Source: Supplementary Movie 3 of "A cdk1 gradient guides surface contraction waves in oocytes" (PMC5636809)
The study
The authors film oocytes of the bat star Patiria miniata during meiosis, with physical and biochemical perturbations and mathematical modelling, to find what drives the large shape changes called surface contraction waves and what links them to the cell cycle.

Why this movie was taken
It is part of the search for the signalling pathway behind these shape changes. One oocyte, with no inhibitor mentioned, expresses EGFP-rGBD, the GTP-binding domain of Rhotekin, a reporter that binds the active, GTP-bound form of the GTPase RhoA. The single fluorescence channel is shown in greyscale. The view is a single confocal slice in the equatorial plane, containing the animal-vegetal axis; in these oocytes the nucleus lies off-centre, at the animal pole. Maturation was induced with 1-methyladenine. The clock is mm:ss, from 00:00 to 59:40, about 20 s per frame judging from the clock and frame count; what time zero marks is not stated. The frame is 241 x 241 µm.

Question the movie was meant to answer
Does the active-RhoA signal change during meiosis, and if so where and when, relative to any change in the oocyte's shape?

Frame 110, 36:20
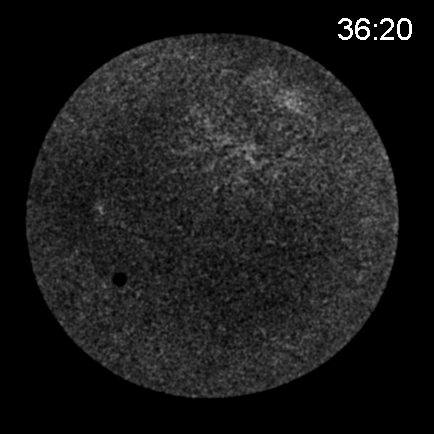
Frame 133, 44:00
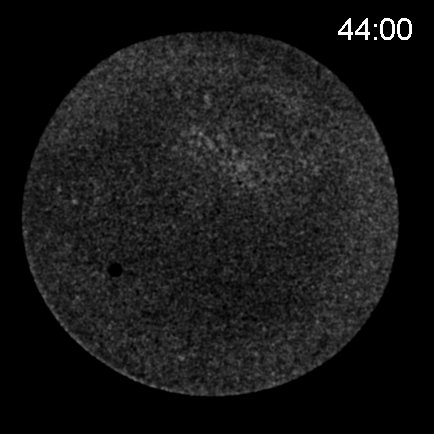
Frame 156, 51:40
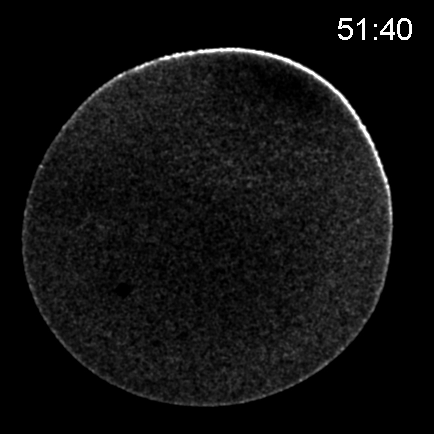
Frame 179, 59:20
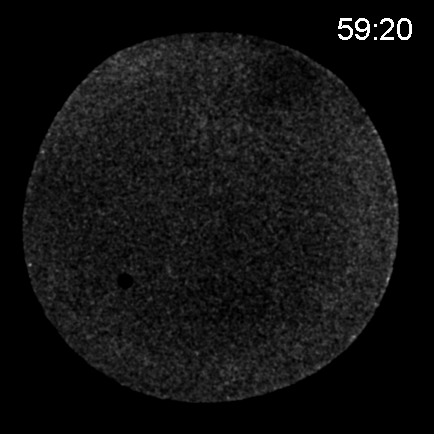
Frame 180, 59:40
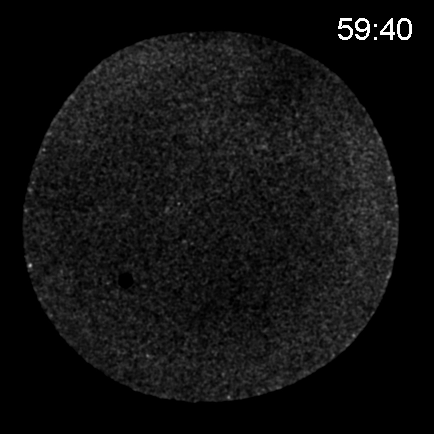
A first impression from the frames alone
The on-front speeds up toward the animal pole while the off-front lags, so the animal cortex switches on almost together and stays on longest. Seen: at 49:20 the two fronts still leave most of the animal cap unlabelled, yet by 51:00 the whole cap is strongly labelled. The notes place the meeting of the fronts at about 50:20. Switch-off is slower: the band narrows over several minutes (52:40, 54:20, 56:00). The vegetal cortex peaks near 46:00 and has already dimmed by 47:40. Inference: a self-propagating trigger wave should move at a roughly constant speed, apart from modest geometric effects where fronts converge. Acceleration with a position-dependent duration fits a phase wave better, in which each patch of cortex crosses a Cdk1 threshold on its own schedule. A flat top to the Cdk1 profile over the animal cap would make that cap fire almost in unison. Different thresholds or delays for switching on and off (activator release versus GAP recruitment) could explain the slower trailing edge. Saturation of the band limits the duration estimates.

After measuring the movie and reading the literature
Rho wave speeds up nearing the animal pole
In one starfish egg cell, the band of active Rho moves along the flanks at about 30-45 µm/min, then switches on the cortex around the animal pole almost at once and leaves it more slowly; myosin in a second cell switches on in the same way.

What is untested comes first. No movie shows cyclin B and Rho in the same oocyte, the Rok-inhibited cap is too dim to measure, and no gap was made in the cortex. The cause of the pattern is therefore inferred.

The pattern itself is real in the one uninhibited Rho oocyte. I followed rim intensity around the contour at every frame. Switch-on begins vegetally at 44.8 min, runs at about 30-45 µm/min along the flanks, reaches about 60 in the animal third and becomes too fast to resolve near the pole; positions within ±37 µm reach half-rise within 0.20 min, and within ±55 µm in 0.55 min. Several onset criteria agree, so clipping does not create it. The off-front crosses the animal region mostly at 24-37 µm/min. Activity lasts about 3 min vegetally, 2-3 on the flank and roughly 4-5 at the cap. The cap value is blurred by clipping, and one normalisation gives only 2.3 min at the pole. Myosin in one other oocyte switches on with the same flattening.

A constant-speed front misses the animal half by 11.8 s rms; a planar threshold moving along the axis misses by 3.8 s. A 20° tilt does not rescue constant speed, although an implausibly large tilt would. Over the whole arc the planar model is only modestly better, and the front is also fast at its vegetal start. Curvature-driven speed-up was not fitted.

The phase-wave reading is the authors' own. Their reply to reviewers says that the front lacks constant local velocity and is better called a phase wave, and Fig. 2g plots this oocyte's kymograph with its steep animal switch-on. They also assign switch-off to Rok-dependent feedback.

One part of the reading fails: a flat-topped Cdk1 profile over the cap. In the one cyclin B oocyte the signal is steepest there, and its iso-levels need 1.25-2.5 min for the last 55 µm, against 0.55 min for Rho onset. They do speed up slightly near the pole, so the disagreement is one of degree, between different cells. In the one Rok-inhibited oocyte the front does not accelerate at 51-102 µm from the pole (24-34 µm/min, control about 60), which hints at a Rok- or contraction-dependent contribution but cannot show it.

The test is to image cyclin B and rGBD in one oocyte, unsaturated and in three dimensions, with and without blebbistatin. The finding is real, already plotted and largely explained; only the cyclin B mismatch at the cap stays open.

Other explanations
1. Constant-speed trigger wave seen in plane: 0.05. Against: rms 20.5 s over the whole arc, cap about 50 s early.
2. Animal pole out of the slice: 0.1 as full cause. For: a free tilt fits almost as well as the planar model (4.1 s animal half, 15.5 s whole arc). Against: that needs ~1.2 or ~0.9 rad; 0.35 rad leaves 8.4 s. Nucleus and animal indentation lie in the slice, and the Methods select in-plane axes. A small tilt may contribute.
3. Clipping or amplitude bias: 0.05. Against: early-rise and steepest-rise criteria agree; fixed-threshold curves are nearly flat at the cap.
4. Curvature-driven speed-up of converging trigger waves: 0.1. Not fitted; untested here.
5. Separate spindle or polar-body Rho zone: 0.1. Against: the near-simultaneous zone is ~75-110 µm of arc, and the paper reports the wave's pattern unchanged without microtubules. Not tested for Rho in the movies opened.
6. Rok- or contraction-dependent acceleration: 0.2. For: Rok-inhibited front 24-34 µm/min at 51-102 µm (24-40 at 55-110 µm by the contour method), control 58-62. Against: 1 oocyte each, cap unmeasurable, no blebbistatin Rho movie.

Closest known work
Nearest: PMC5636809 (source, opened). Same oocyte, kymograph and phase-wave conclusion; left over as new are only the local speeds, durations and the cyclin B comparison at the cap.
PMC6264906 (opened, passages): starfish contraction waves modelled as a band of constant angular speed and constant width; here speed and duration vary with position.
PMC9206115 (abstract only): the GAP RGA-3/4 chases Rho waves; relevant to switch-off.
PMC5362241 (abstract only): bistable RhoA fronts with advection in junctions; theory only.
Later Cdk1-guided Rho models and Drosophila sweep-wave papers are remembered leads; searches did not return the papers themselves.

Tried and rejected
Subcortex-normalised kymographs: on-front unchanged, off times noisy. Outer-shoulder intensity as an unsaturated proxy: too noisy. Free tilt model: fits only with implausible tilt. Movie 4 with a fixed outline: amplitude below 50 grey levels within ~35-50 µm of the pole, cap speeds discarded. Movie 5 shape wave: flattening weak and one flank distorted by an attached object, so no same-oocyte front speed.

